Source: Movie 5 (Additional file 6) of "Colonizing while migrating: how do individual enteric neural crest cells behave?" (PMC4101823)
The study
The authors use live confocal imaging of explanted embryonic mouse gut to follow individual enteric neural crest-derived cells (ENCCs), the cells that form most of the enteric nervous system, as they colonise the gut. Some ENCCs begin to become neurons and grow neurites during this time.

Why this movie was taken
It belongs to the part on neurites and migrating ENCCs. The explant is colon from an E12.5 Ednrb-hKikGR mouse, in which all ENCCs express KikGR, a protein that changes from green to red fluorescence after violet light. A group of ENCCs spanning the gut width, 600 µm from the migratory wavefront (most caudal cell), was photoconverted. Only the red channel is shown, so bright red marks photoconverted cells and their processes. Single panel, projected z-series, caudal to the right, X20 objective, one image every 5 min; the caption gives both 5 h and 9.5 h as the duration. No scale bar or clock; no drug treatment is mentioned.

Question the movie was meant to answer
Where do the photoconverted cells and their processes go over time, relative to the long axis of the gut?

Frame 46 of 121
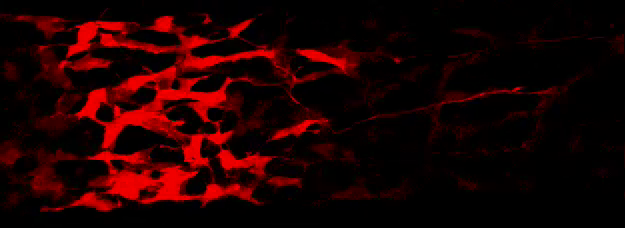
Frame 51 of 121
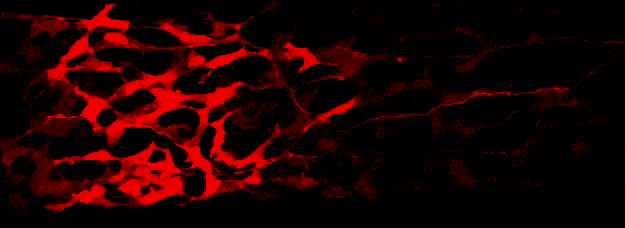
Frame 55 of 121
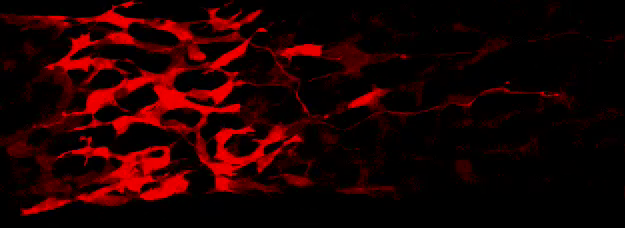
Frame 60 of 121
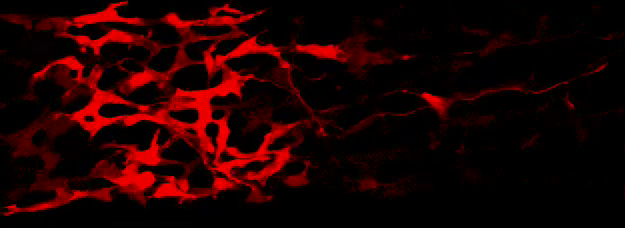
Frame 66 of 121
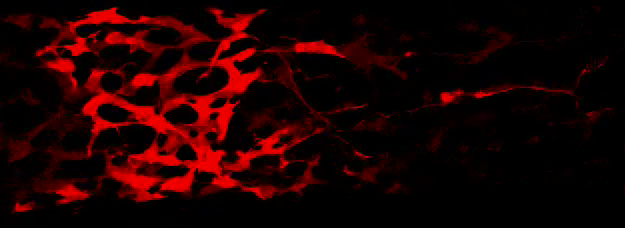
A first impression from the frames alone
The solitary ENCC advances more slowly after settling on the neurite than on its way there. Seen in frames: from leaving the marginal cluster (about frame 46) to settling on the shaft (about frame 60), the cell covers a caudal distance roughly equal to what it then needs about three times as many frames to cover (60-103). The slow phase includes stretching both ways, an oral slip and shuttling. Established knowledge: ENCCs often migrate in close association with neurites, usually read as guidance. Inference: in this case contact may hold or brake the cell, and the fastest stretch (about 55-59) comes just before it settles. Alternatives are ordinary speed variation, preparation for division, or the cell already using the shaft before frame 55.

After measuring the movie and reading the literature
Migrating gut neural cell slows along a neurite
One labelled gut neural crest cell (1 of 1 that could be scored) advances about three times more slowly after joining a neurite, through pauses and back-steps, and this single cell fits ordinary stop-and-go migration better than braking by the neurite, although cause could not be tested.

Cause first: whether the neurite slows this cell cannot be tested here. That needs 3D contact, the green channel and many cells. What follows concerns 1 cell in 1 explant.

Enteric neural crest cells colonise the gut as intermingling strands and often use neurites as a substrate. The first reader saw one bright cell slow after settling on a neurite and suggested the neurite held it.

The slowing is seen. The segmented cell advanced 137.5 px in 14 frames before settling and 124.7 px in the next 43, a 3.4-fold fall, with back-steps rising from 1 of 14 to 16 of 43. Other boundary choices give 1.3 to 4.2. Drift is a few pixels. With the Figure 6A bar this is about 158 against 47 um/h.

Braking is not supported. The fastest stretch (frames 55-60) overlaps first contact and settling. On the shaft the cell later advanced at 107 um/h over frames 72-83. After leaving it made only 43-68 um/h, so there was no release. Faint red cells touch it on the shaft, so 'solitary' is unproven. In Movie 6 one measured cell moved 9.5 px per frame along a neurite, and one neighbour crossed the neurite without being held. Its speed in um/h is uncertain because Figure 7D's labels disagree with the caption's interval. Regional mean speeds in the paper are about 42-70 um/h and its fastest cells about 140, so the approach, not the shaft phase, looks exceptional.

Some measurements go the other way. No shaft window of 5, 10 or 14 frames equals the best approach window. Back-steps concentrate on the shaft. In Movie 1 a threefold drop is common in one tracked cell (77% of windows) but not the other (10%), so ordinary variation explains such a drop only partly. The approach touched the neurite's rostral limb and the exit ran near another neurite, so neither is a clean control. Contact is judged by eye; two automatic measurements failed.

The paper shows this cell in Figure 6A but discusses only neurites. It already reports variable speed, reversals, neurite use and detachment. Only the single-cell numbers are new.

I put ordinary stop-and-go migration at about 65%, strand-mate contact at 15%, neurite braking at 13%, division or differentiation at 5% and artefact at 2%.

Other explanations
(a) Contact with other ENCCs on the same strand (about 15%). For: faint red cells lie just caudal on the shaft and touch it at 57-66; 'solitary' is unproven because green cells are invisible. Against: the paper finds non-solitary ENCCs faster than solitary within 150 um of the wavefront. Test needed: green channel; not available.
(b) Neurite contact brakes or holds the cell (about 13%). For: timing, back-steps concentrated on the shaft, no equal-length shaft window as fast, adhesive contacts in Fig 7E. Against: fast at first contact, later runs on shaft, no release on leaving, Movie 6 cell. Test needed: many on/off cells; not available.
(c) Division or neuronal differentiation (about 5%). For: rounded around 97-106; the paper's neurons are slower (43 v 64 um/h). Against: no two daughters seen; fragments at 65 and 71 re-merge. No marker to test differentiation.
(d) Drift, frame-rate or segmentation artefact (about 2%): drift a few px, no repeated frames.

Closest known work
PMC4101823 (source, opened) is the nearest: same explant, same kinds of behaviour (variable speed, reversal, substrate use, detachment). What is left as new is only the single-cell numbers for before, on and after the neurite.
PMC3725693 (review, opened at matching passages): chains associated with neurites, complex individual paths; no on/off speed comparison in those passages.
PMC3445819 and PMC4448751: search abstracts only, not opened; different cells or assays.
Druckenbrod and Epstein 2007: known only from the source paper's description.

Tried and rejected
Drift: too small. Repeated frames: none. Automatic cell-neurite gap: failed twice, not used. Division: no daughters. Boundary choice: ratio 1.3-4.2, always above 1. Movie 6 speed in um/h: unreliable, because caption and Fig 7D imply different intervals. Seven literature searches found no on/off-neurite ENCC speed measurement; titles and abstracts only.

